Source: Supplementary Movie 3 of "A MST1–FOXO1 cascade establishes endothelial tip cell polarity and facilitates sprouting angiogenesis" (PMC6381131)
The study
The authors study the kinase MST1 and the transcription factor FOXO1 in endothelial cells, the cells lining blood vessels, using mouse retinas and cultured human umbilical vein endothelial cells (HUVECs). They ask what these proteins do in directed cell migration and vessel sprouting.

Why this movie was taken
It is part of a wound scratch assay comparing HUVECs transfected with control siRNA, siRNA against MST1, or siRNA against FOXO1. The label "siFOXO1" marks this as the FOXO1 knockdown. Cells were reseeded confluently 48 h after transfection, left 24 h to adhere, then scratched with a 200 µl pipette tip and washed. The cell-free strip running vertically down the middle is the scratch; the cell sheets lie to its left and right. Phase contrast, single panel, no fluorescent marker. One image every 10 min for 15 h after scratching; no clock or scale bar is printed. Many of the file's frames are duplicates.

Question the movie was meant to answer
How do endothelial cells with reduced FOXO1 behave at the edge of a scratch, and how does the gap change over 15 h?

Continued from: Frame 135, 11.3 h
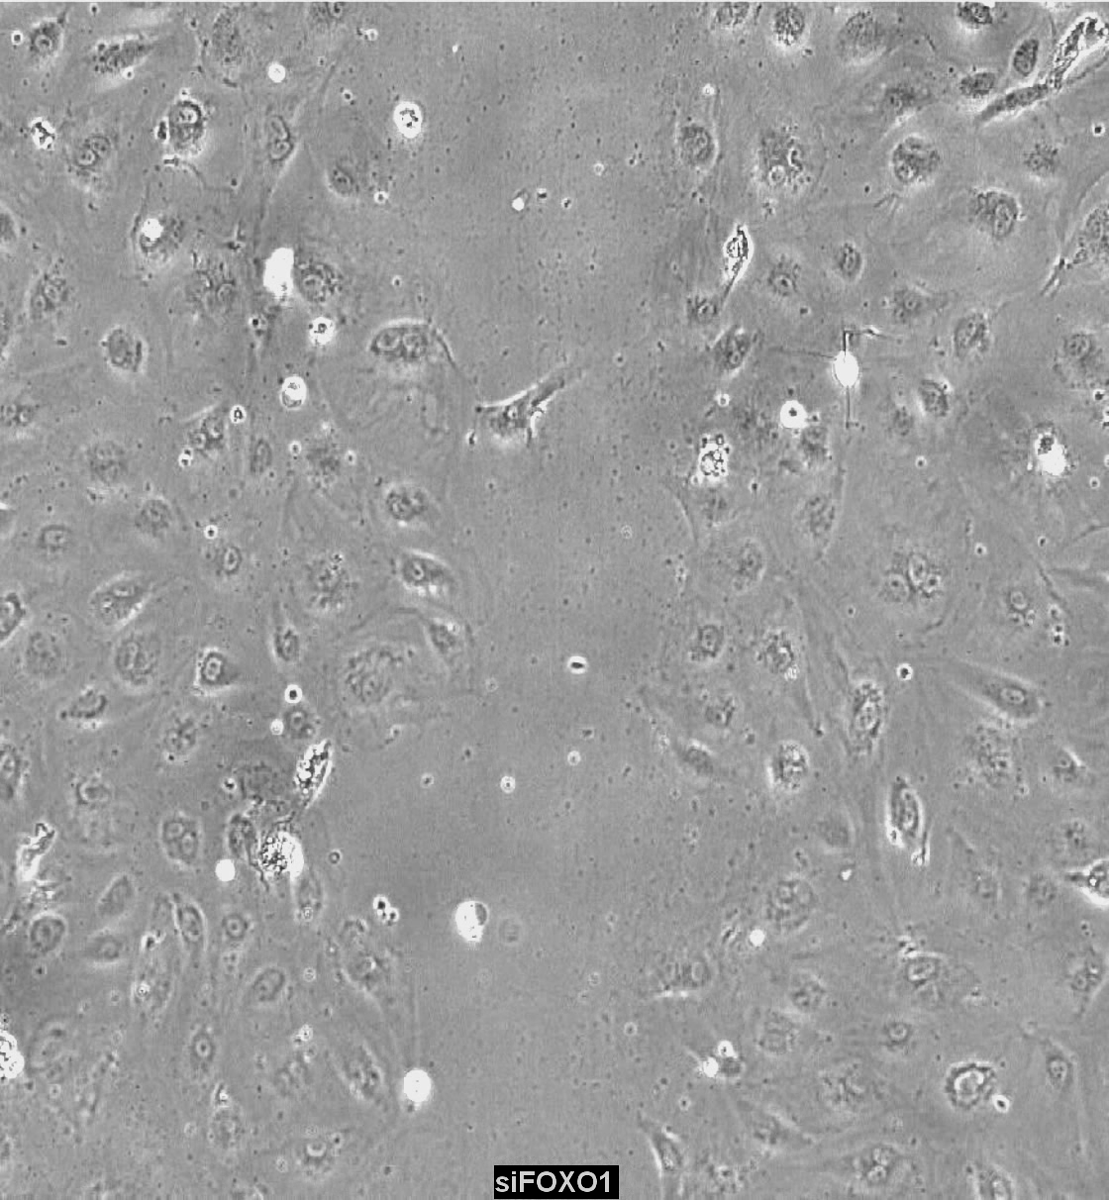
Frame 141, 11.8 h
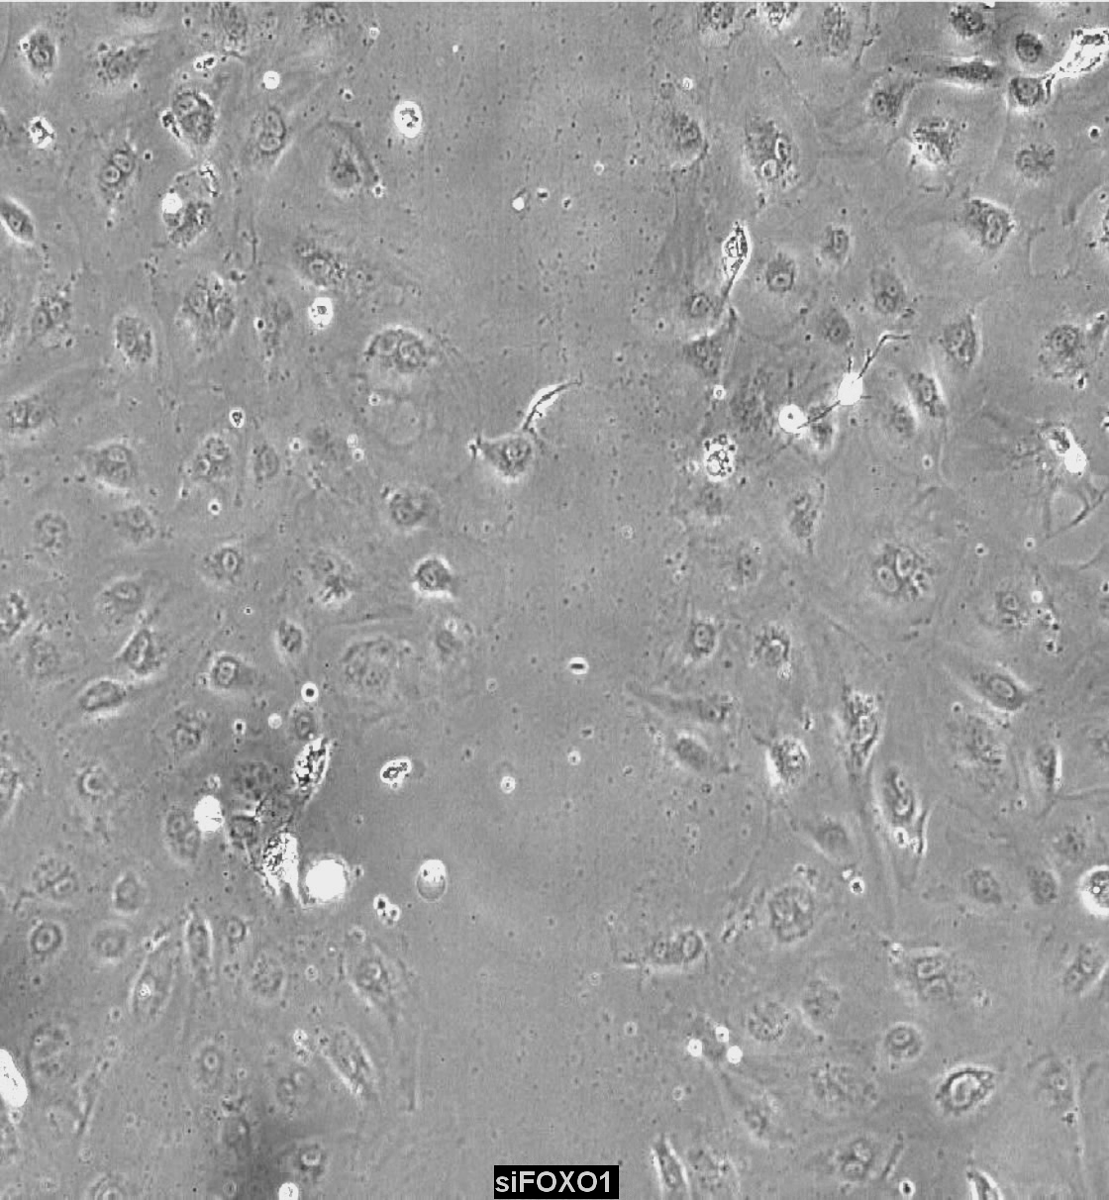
The upper-left leader among these FOXO1-depleted cells fails to turn its process into a working front. The process first lengthens beyond the particle and ends in a small fan near 11.5 h, so it is a true protrusion. It then thins, turns bright, probably as it lifts off the substrate, and by 11.8 h begins to shorten. Meanwhile the nucleus and compact body slide farther along the wound edge with no inward gain. Adhesions at the tip probably failed to hold, so myosin traction draws the body toward other attachments.

The follower's thin process still reaches the leader until about 11.6 h and then frays as the leader slides away; its nuclei hardly move. Higher on that border another cell opens a broad, curved lamella by 11.8 h, probably through Rac-driven actin assembly, while midway down a cell contracts and brightens.

On the right, the small cell shifts gapward below its contracted neighbour. Two cells lower down narrow into pointed gapward processes, but their nuclei gain little inward. Protrusion therefore continues, with little coordinated body advance, and the gap stays open. The large bright bodies come and go suddenly, as floating cells would.

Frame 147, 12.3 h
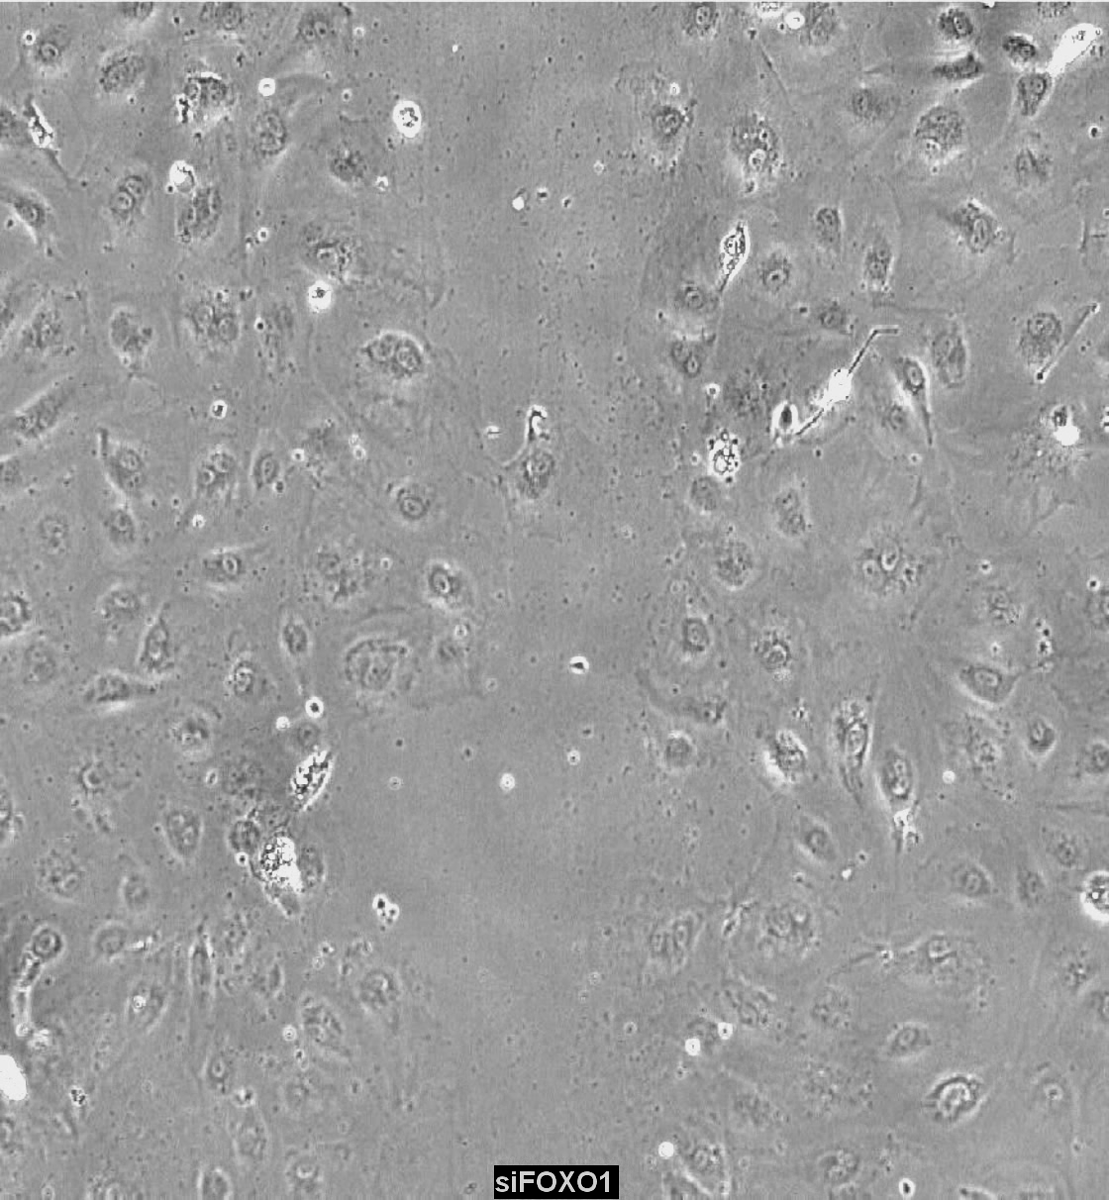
The FOXO1-depleted leader at the upper left is giving up its failed front and polarising again. The bright process shortens steadily until, by about 12.1 h, it ends at the bright particle the cell had gripped, to which a short neck still ties it. The nucleus moves a little into the gap, and a thin margin opens on the opposite side. Tip adhesions have probably released, letting myosin tension reel the process in while Rac-driven spreading builds a front elsewhere, though that front points largely along the wound edge.

Just above the follower, a border cell spreads a broad, ragged sheet gapward with little nuclear advance, and the follower itself stays put. The contracted cell midway down that border flattens again, so its rounding was reversible, neither lasting damage nor division. The lower-left spindle also flattens and loses its stretched shape.

On the right, a round, bright body that had stayed contracted beside the granular one since the first hours opens into a small, dark, elongated cell at about 12.3 h. At least one such body is therefore probably a living cell that can re-elongate. The uppermost border cell and one of the lower pointed cells shift inward by a fraction of a nucleus length, and the latter rounds up its shape. The sheets advance slightly, but the gap stays open.

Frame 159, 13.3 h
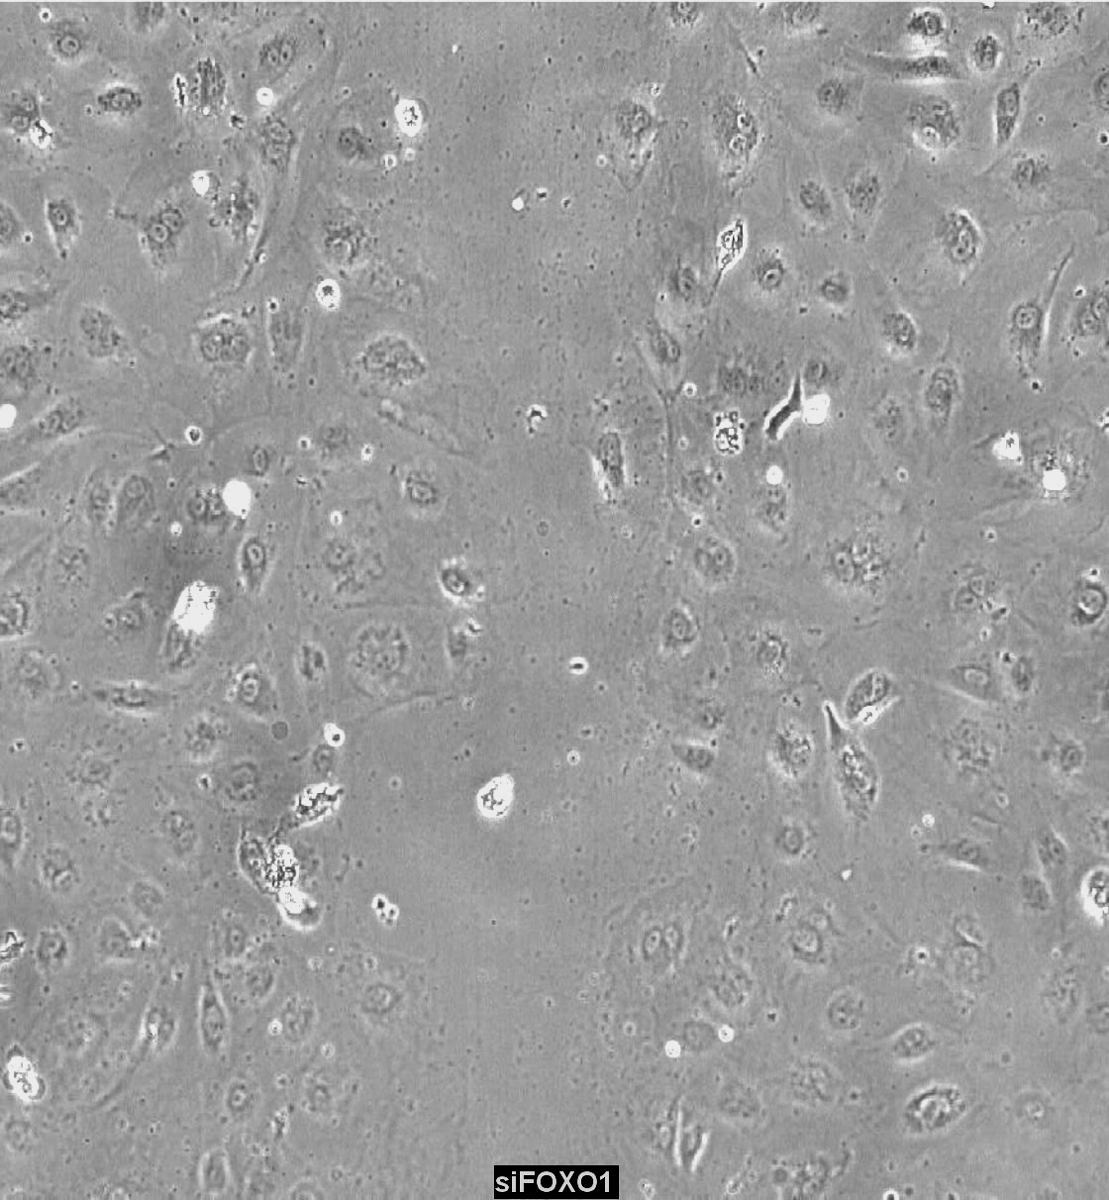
The FOXO1-depleted leader from the upper left makes its most direct inward move. By about 12.6 h it lets go of the bright particle, which stays where it lay before the cell arrived. The nucleus then travels well over a nuclear width toward the opposite sheet in fairly steady steps, and the elongated body now lies beside the right border. Releasing this anchorage probably freed myosin traction to carry the body across, though the timing is only suggestive. Its left-sheet neighbours lag far behind, so this is largely single-cell migration, with no clear junction on the far side yet.

The uppermost right-border cell also advances, reversing its earlier sliding. Below it, another right-border cell gains a little inward but draws out a long, thin process along the edge. Just behind, the small dark cell that opened from a round body lengthens into a forked shape, while the spiky bright body beside it pulls in its long processes and rounds up. Midway down the left border, one cell contracts and brightens with little nuclear gain. The gap is almost bridged locally by the leader, but stays open lower down, so uneven persistence still limits closure.

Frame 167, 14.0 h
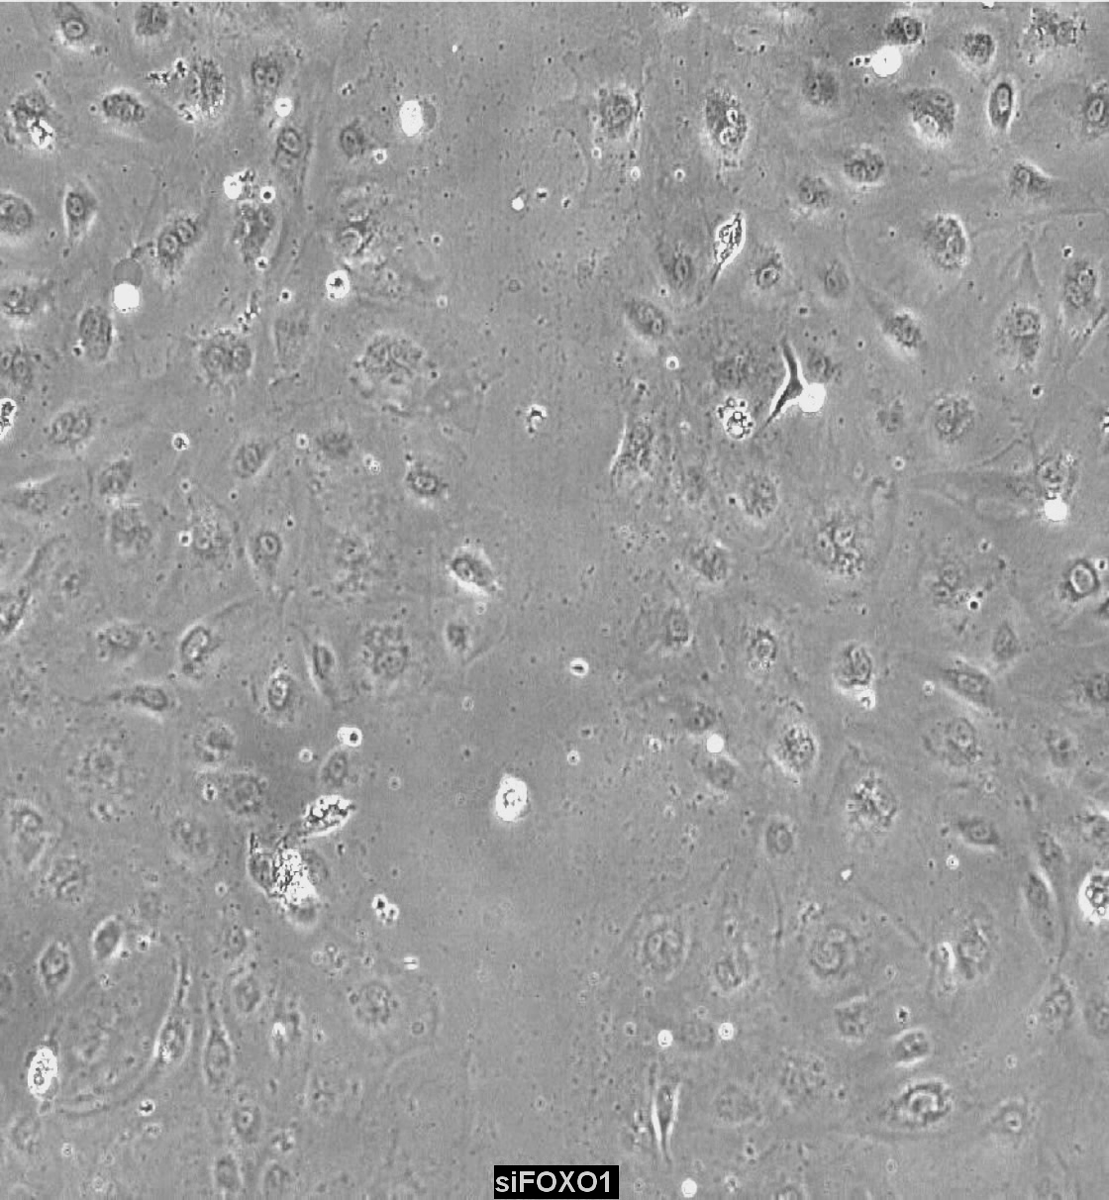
The FOXO1-depleted leader is probably slowing and settling against the opposite sheet. Its nucleus shifts only slightly farther across, mostly after 13.6 h, while its narrow body widens against the right-border cells. Contact with those cells may be restraining its front, but phase contrast cannot show whether VE-cadherin junctions are forming. The ragged-sheeted follower barely moves its nuclei, so the leader bridges the gap largely alone.

The right-border cell above it loses its long process along the edge and moves its nucleus gapward, so here rear release does accompany advance, unlike at 9.1 h. A spindle near the bottom also shifts inward, but another right-border cell retreats.

Midway down the left border, the contracted cell elongates and creeps gapward, while the cell below flattens behind a thin curved margin, consistent with renewed Rac-driven spreading. The bright bodies over the left sheet leave flat cells exposed, confirming floating material. The lower gap remains open, with inward steps still uncoordinated.

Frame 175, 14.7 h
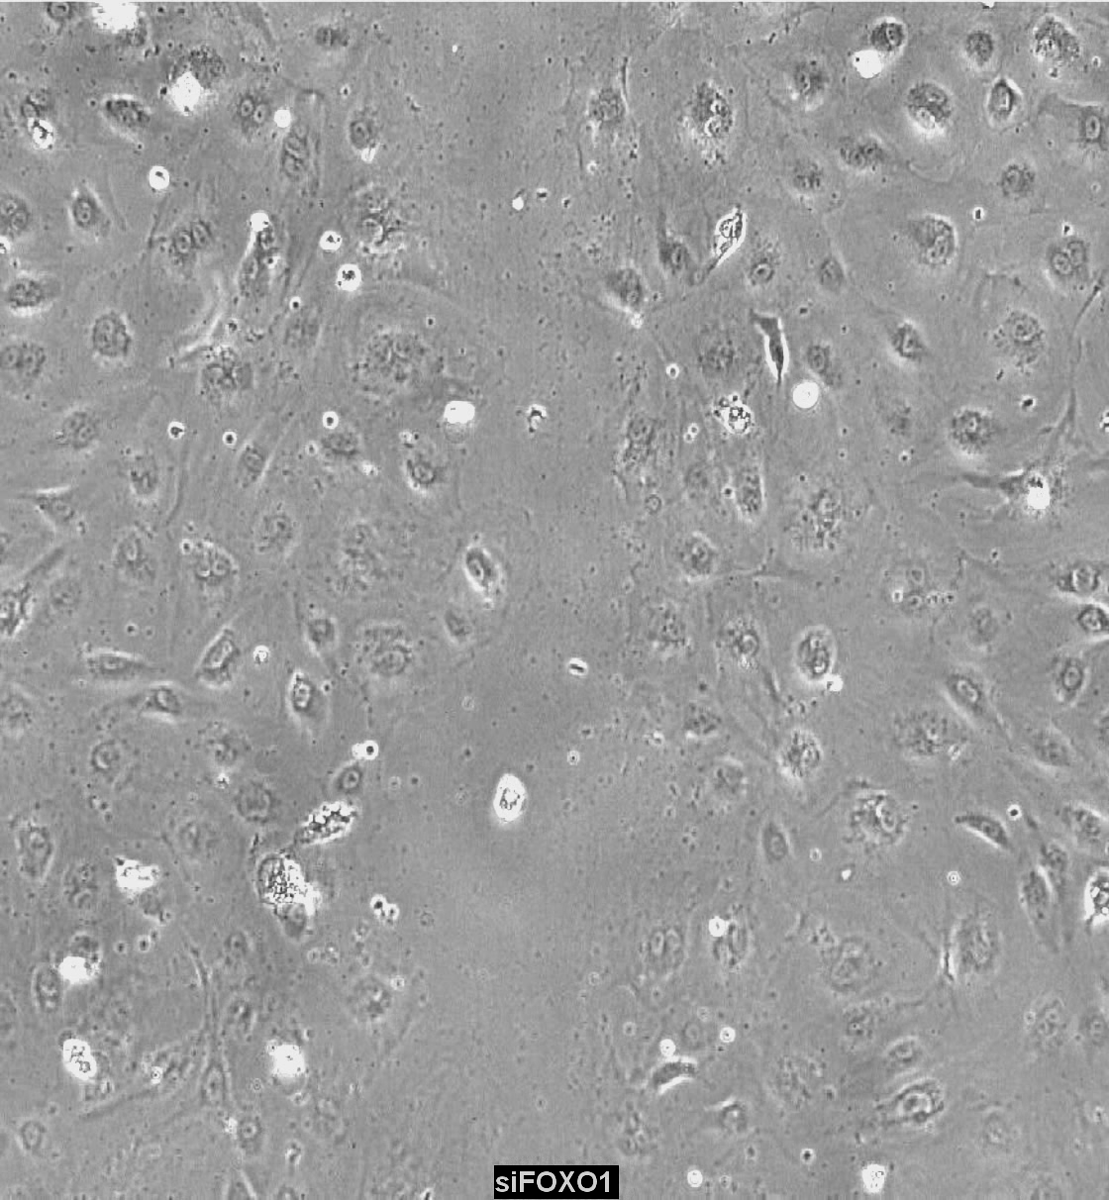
The FOXO1-depleted leader has stopped crossing and is settling beside the right sheet. Its nucleus hardly shifts, while its bright edge flattens, supporting the earlier reading; engaged adhesions and contact restraint are likely, but junctions remain invisible. The left-sheet follower now has a broad lamella with a smoother curved margin, yet its nuclei stay almost still, so Rac-driven spreading again outruns myosin-driven body movement.

The right sheet moves more. The uppermost sliding cell gains inward but travels partly along the edge. Midway down, one cell creeps gapward, drawing out a thin rear process, and a cell behind it advances about a nucleus length. A contracted, dark cell slides along the edge instead, and the lowest spindle shortens into a crescent whose convex side faces along the wound, perhaps a reorganised front.

Deep in the lower left sheet, one of two elongated cells flattens and loses its long process without clear advance. As recording nears its end, motility persists, but the lower gap remains open. Whether this uneven steering reflects FOXO1 loss needs the control.

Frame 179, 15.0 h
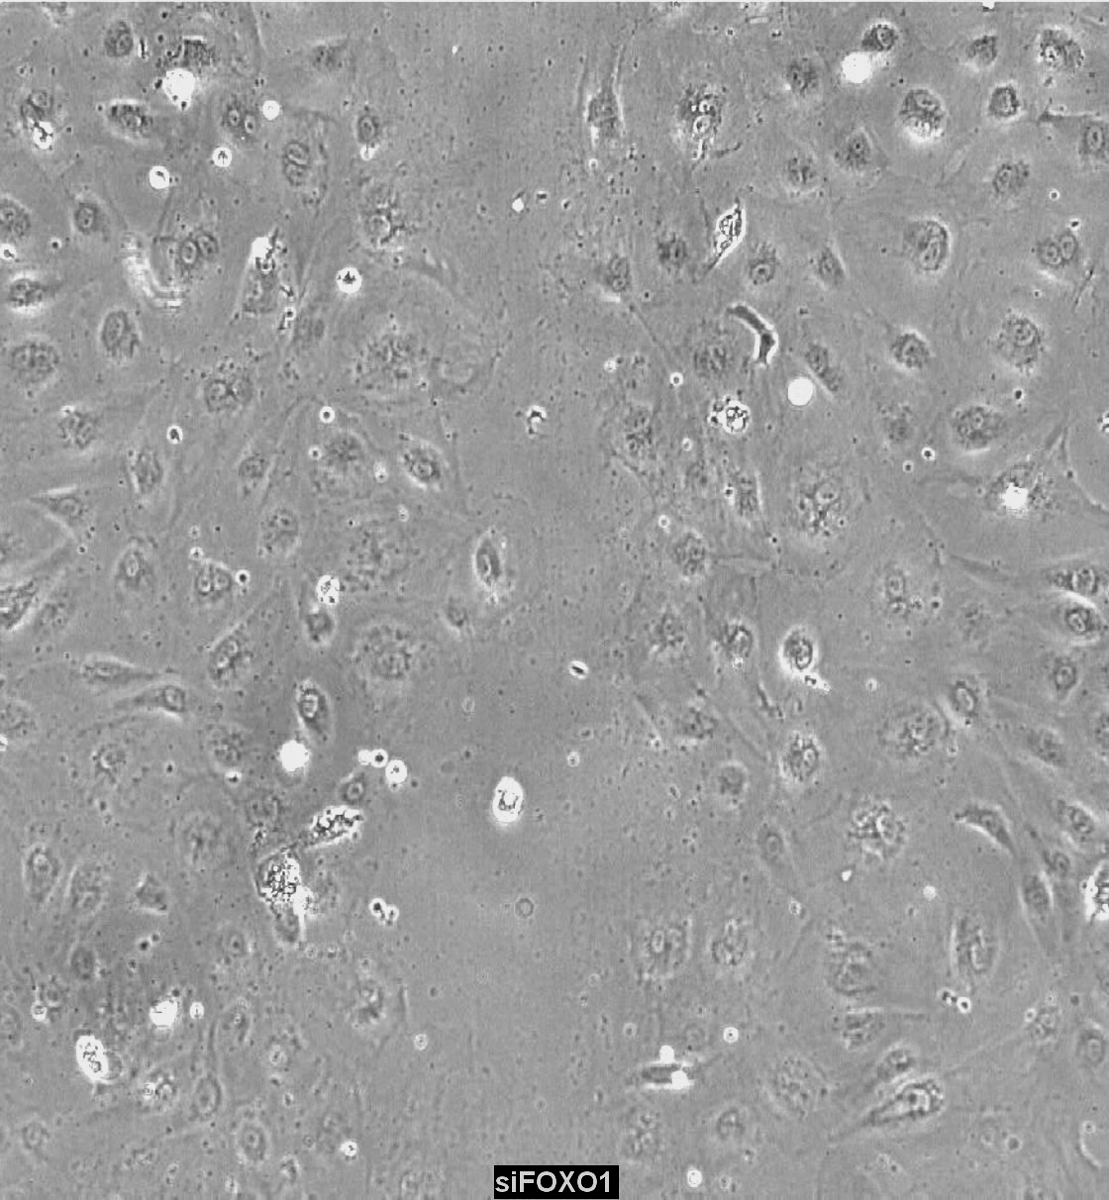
These FOXO1-depleted cells end the recording still protruding, and the gap is still open. In the upper left sheet, the follower's lamella pushes farther into the gap with a ruffled, curved margin while its nuclei stay put. Rac-driven spreading is again outpacing myosin-driven traction. Midway down that border, the bright-edged cell holds a thin fan and its nucleus moves only slightly. Opposite the follower, a right-border cell shifts a little gapward, drawing out a thin rear process, while the uppermost cell on that side narrows along the edge.

Behind the right border, a branched cell under a round, bright body spreads thin cytoplasm between its processes, while the bright body stays; spreading continues there, but it is not clearly recovery of a contracted cell. The dark, contracted cell only bends into a crescent.

Over 15 h, these cells could spread, polarise and migrate, and the gap lost about three quarters of its width, more in the upper half than in the lower. Sideways travel, withdrawn fronts and lone crossing still left closure incomplete. The control siRNA sheets of the same series close completely in this time, so slower closure fits FOXO1 loss, although one field of each cannot prove it.

